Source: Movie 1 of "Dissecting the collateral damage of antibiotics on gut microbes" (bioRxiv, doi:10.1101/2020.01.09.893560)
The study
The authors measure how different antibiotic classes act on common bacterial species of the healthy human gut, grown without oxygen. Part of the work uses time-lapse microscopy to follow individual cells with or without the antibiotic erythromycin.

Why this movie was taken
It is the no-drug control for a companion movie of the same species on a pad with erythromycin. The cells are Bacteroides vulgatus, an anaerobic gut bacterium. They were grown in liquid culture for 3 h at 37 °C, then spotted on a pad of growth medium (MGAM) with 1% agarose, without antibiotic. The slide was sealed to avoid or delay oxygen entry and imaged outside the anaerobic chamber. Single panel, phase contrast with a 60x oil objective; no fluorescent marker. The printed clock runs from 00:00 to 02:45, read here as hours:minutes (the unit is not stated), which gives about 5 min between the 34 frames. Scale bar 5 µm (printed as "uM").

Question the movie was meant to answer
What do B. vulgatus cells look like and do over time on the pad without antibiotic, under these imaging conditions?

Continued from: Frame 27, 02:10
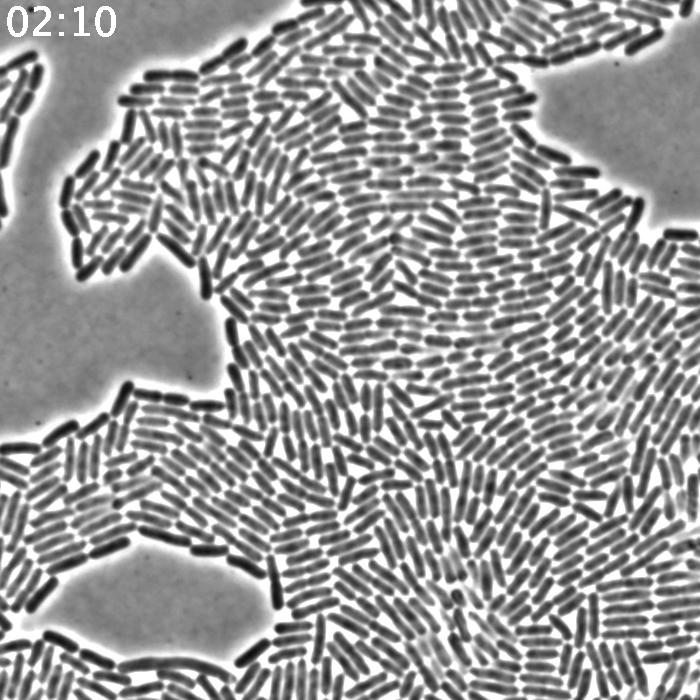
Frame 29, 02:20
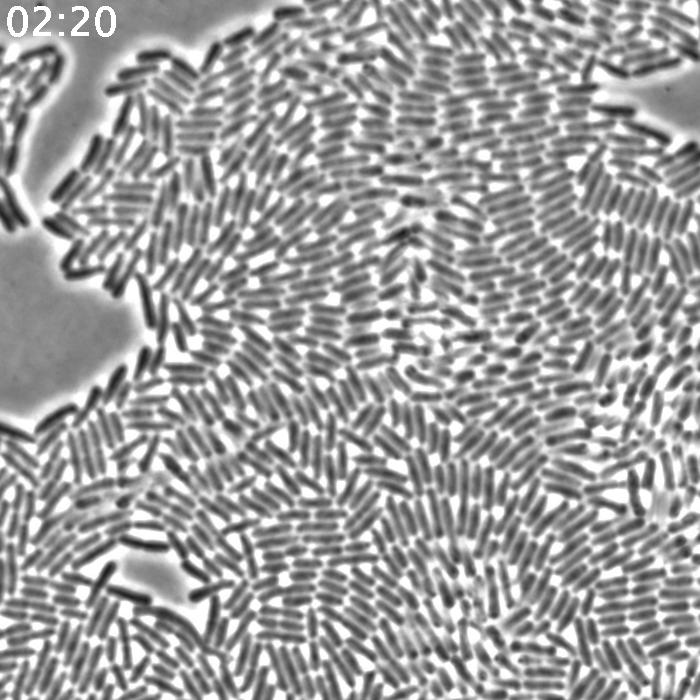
The cells keep elongating, but they are running out of in-plane space. The enclosed lower-left pocket shrinks to roughly one cell length across, the upper-right bay narrows to a wedge, and a separate colony at the left edge has almost reached the main colony's flank.

Beside the upper-right bay, mixed-angle rods form a short palisade by 02:15, then extend into a longer row of parallel, visibly longer rods. Growth pressure against the closing margin probably drives this ordering.

The interior does the opposite. A disordered seam in the central lobe spreads by 02:20, with short dark bodies and bright gaps replacing neat rows; another patch expands on the right. Rods far from an edge probably tilt or slip into a second layer, though slightly softer focus adds blur and local lysis remains possible. The long cell bends further as the pocket collapses, without a clear septum.

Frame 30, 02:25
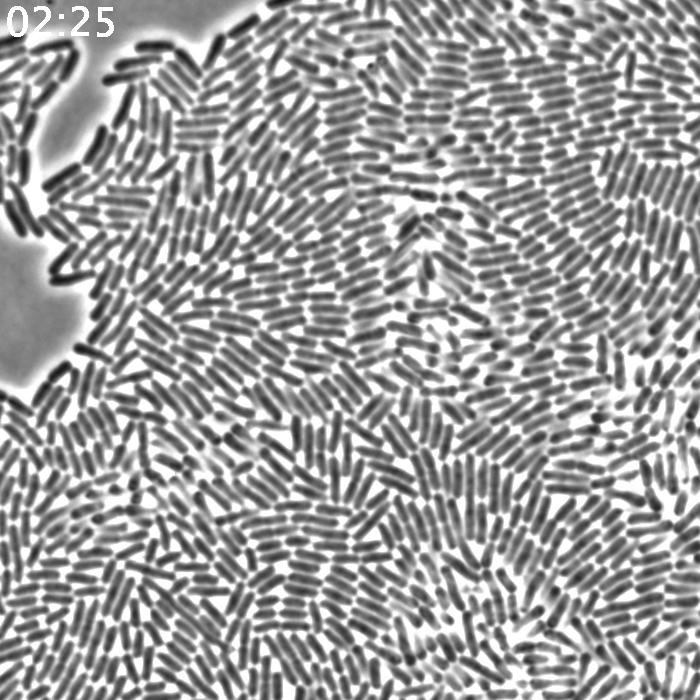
The cells have now used up most of the remaining in-plane space. Within 5 min, rods pack both the lower-left pocket and the upper-right wedge, and the left-edge colony meets the main colony's flank, pinching a narrow channel off from the left bay. The bay's concave corner advances by about one to two cell lengths. Such gaps probably close fast because growing rods push in from several sides.

The palisade beside the former wedge keeps its order after the margin disappears, with level rows now pressed against its ends. Neighbour packing can therefore hold the alignment once formed.

Sharper focus does not remove the disorder in the central seam, so blur alone cannot explain it. It resolves many intact rods at sharply different angles, among short dark bodies, favouring tilting or overlap over widespread lysis. The lower-centre patch opens wider bright gaps, and disorder appears near the closed pocket, probably as compression lifts more rods. The long cell can no longer be followed confidently.

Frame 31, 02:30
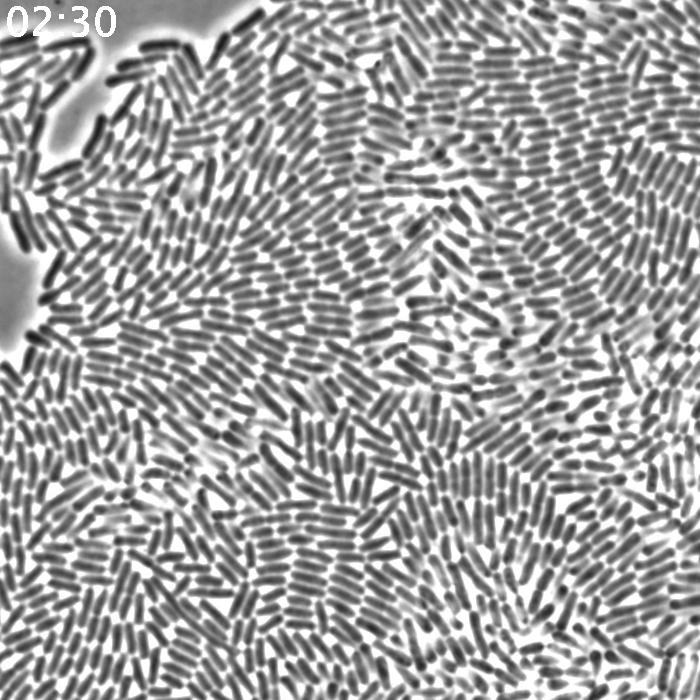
Division now runs ahead of elongation, so the crowd is making more but shorter cells. The packed layer widens by only about 2% in area over 5 min, ranging from 1% in the lower right to 7% near the remaining bay, whereas the same kind of measurement gave 10–14% before 02:00. Countable cells rise by about 8% while their median length falls from about 2.2 to 2.0 µm, and nearby level stacks show long rods becoming short end-to-end daughters. Growth is therefore slowing while septation continues; nutrient or space limitation, or oxygen, could each do this.

The left bay's concave corner still advances by about one and a half cell lengths. It is the last outlet, so even slight expansion of the surrounding layer can fill it as rods converge there. The left-edge colony packs tightly against the main flank, and their channel narrows.

The central seam stays disordered, and short dark bodies become more numerous in the right-hand patch, favouring tilting or overlap, although shorter cells contribute. A smaller patch, blurred and dark-spotted since 02:25, spreads to neighbouring rods only about three cell lengths from the channel. Lifting is therefore probably not confined to rods far from an edge, as I suggested; local misfit may matter too. Widespread lysis is not evident.

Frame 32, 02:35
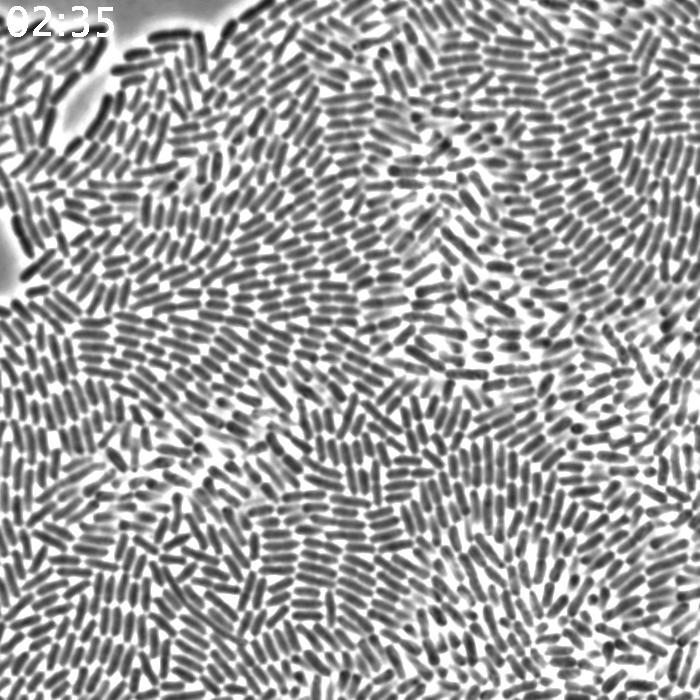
Cells keep dividing but now elongate little. The packed layer expands by only about 1% in area over 5 min, from almost none in the lower right to about 4% near the closing margins, roughly a tenth of the earlier pace. Countable cells nevertheless rise by about 10%, and few exceed 3.5 µm. Rods in flat, ordered files can be followed one for one, splitting into short daughters without lengthening much, so tilting alone cannot account for the short bodies. Cells that have already begun the cycle probably finish septation as their biomass growth falls.

The disordered seam is not dead: one long oblique rod there lengthens by roughly a tenth, and most bodies keep intact outlines.

Some rods probably still leave the plane. Beyond the seam's lower right, one body looks dark, round and about one cell width across, as a rod standing nearly on end would, though a tilted short daughter is possible. The patch near the former lower-left pocket opens a wider bright band between blurred cells, while neat files persist beside it.

At the margins, the left bay shrinks as its lower edge advances, and the upper channel narrows between rods lying along its sides.

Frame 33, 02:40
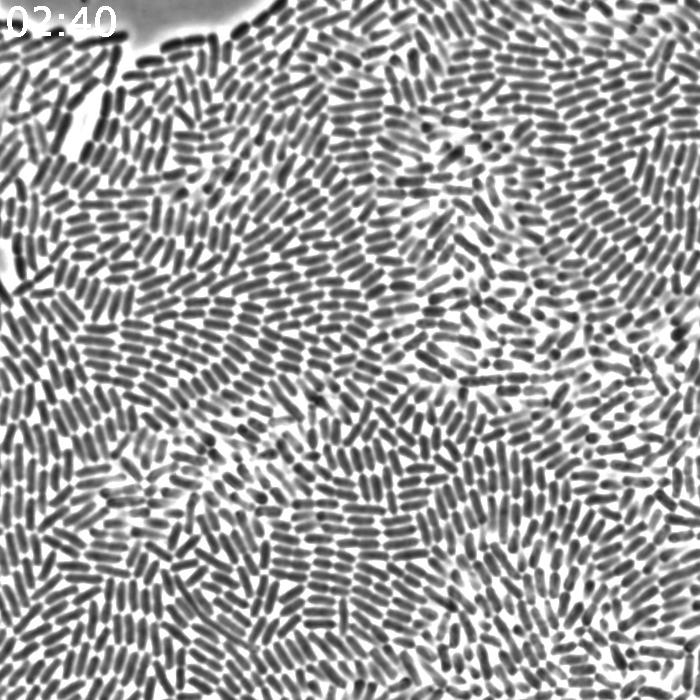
Elongation has nearly stopped across the packed layer, while some cells still finish dividing. Neighbouring rods keep almost the same arrangement over 5 min, and the layer expands by only about 1% in area, between none and 3% by region. Countable cells rise by about 5%, median length is about 1.9 µm, and almost no rod exceeds 3.5 µm. Continued septation with little elongation shortens cells, much as bacteria do when entering a nutrient-limited state. Falling nutrients, accumulated acids, pressure or slow oxygen entry could cause it; nothing here separates them.

Septation continues at the margin too: the long notched rod beside the left bay turns nearly upright as it separates into end-to-end daughters. The bay shrinks to a sliver and the upper channel to a slit one to two cells wide, so small residual growth and rearrangement still close the last gaps.

The small patch near the channel extends toward the interior, with dark rods overlapping blurred outlines and one rod showing a single dark end, as a tilted cell might. New dark spots appear near the former lower-left pocket and the right edge. Widespread lysis is still not evident.

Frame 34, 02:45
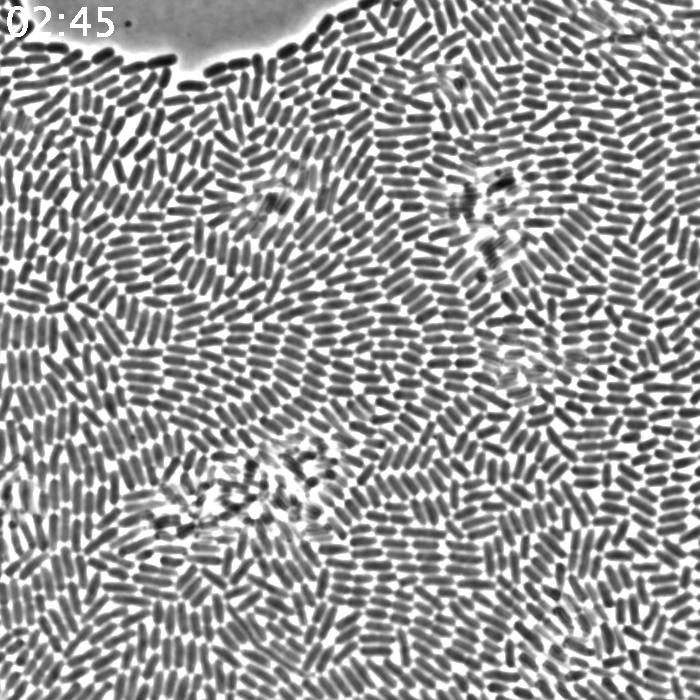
The cells end as a crowded layer of short rods with a few compact sites of overlap. Their median length, about 1.9 µm, is unchanged over the last 5 min, and almost none is longer than 3.5 µm, so the shortening reached earlier persists even where rods lie flat and sharply outlined. It is not just an effect of tilt.

Much of the right-hand and central disorder disappears within 5 min: tapered, irregular bodies give way to flat, closely packed rods of the same short size as their neighbours. The view also jumps by about 5 µm, far more than in earlier steps, and the image is somewhat sharper. Many rods may have been only slightly tilted and lain back down, perhaps as the pad or sample settled, but a changed focus probably contributes.

I therefore read too much of that disorder as cells leaving the plane for good. Overlap is clearer where dark bodies and fine cross-stripes cover paler rods, in the remaining seam patches, near the channel and, most extensively, by the former lower-left pocket.

The left sliver and upper channel have filled, leaving only the outer margin open. Widespread lysis is not evident: the cells appear to have slowed, not died.

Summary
*B. vulgatus* rods grow by lengthening at nearly constant width, septate near midcell and repeat. On this pad the cycle was already running at 00:00, and single rods and pairs became microcolonies of roughly 4–16 cells by 00:55. Length and number both gave a doubling time near 25 min. Sisters first slid side by side; later files buckled, new septa acted as hinges and end cells pivoted, probably because pad friction resisted elongation. From about 01:10 microcolonies met, and by 01:50 expansion was linking most of them. Between 02:00 and 02:25 the main internal gaps filled, and disordered patches appeared, probably where rods tilted or overlapped under compression. Then growth slowed sharply: the packed layer expanded by about 2% in area between 02:25 and 02:30 and about 1% between 02:35 and 02:40, against 10–14% per 5 min before 02:00. Division continued, so median length fell from about 2.4 µm at 02:10 to 1.9 µm by 02:40. By 02:45 some disorder had resolved into flat, ordered short rods. Widespread lysis was never evident, though local lysis within patches cannot be excluded.

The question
Without antibiotic, the cells stay intact, phase-dark rods that elongate, divide repeatedly and build an almost continuous layer, growing fast until about 02:00 (compare 00:00, 00:55 and 01:35). Afterwards they slow and shorten as the field fills (02:30, 02:40). The clock must be hours:minutes, because minutes:seconds would mean doubling in 25 s. In the companion movie on erythromycin, cells of this species show no obvious growth or microcolony formation over five hours and many become unevenly dense, so the early growth here is a clear contrast. Oxygen was not measured. Aeration stops growth of the related *B. thetaiotaomicron* almost at once without killing it (PMC5210497), so oxygen was evidently not limiting early, but slow entry remains one candidate for the late slowing.

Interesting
1. Growth and division uncouple at the end. From 02:25 to 02:45 countable cells rise by about a third while the layer barely expands, so cells shorten. Confidence is high for slowing and shortening, low for cause: nutrients, acids, pressure or oxygen could each act. Repeating this with fresh medium flowing past, or with a controlled gas supply, would separate them.

2. Relatives keep a loosely shared division phase even after colonies merge (01:35–01:40). Inherited size and cycle stage could explain it. Confidence is moderate, since lineages were followed by eye. Lineage tracking could test whether ancestry predicts division time better than position does.

3. Disorder starts in the crowded interior and partly reverses by 02:45. In *E. coli* microcolonies, compression lifts cells into a second layer near the centre or where colonies collide (PMC4208374), and similar patches appear in the drug-free *B. uniformis* movie. The reversal coincides with a jump of the view and a sharper image, so settling of the sample and a focus change may both contribute. Confidence is moderate for overlap, low for cause. Three-dimensional imaging with a membrane-integrity dye, on pads of different stiffness, would separate tilting from lysis.

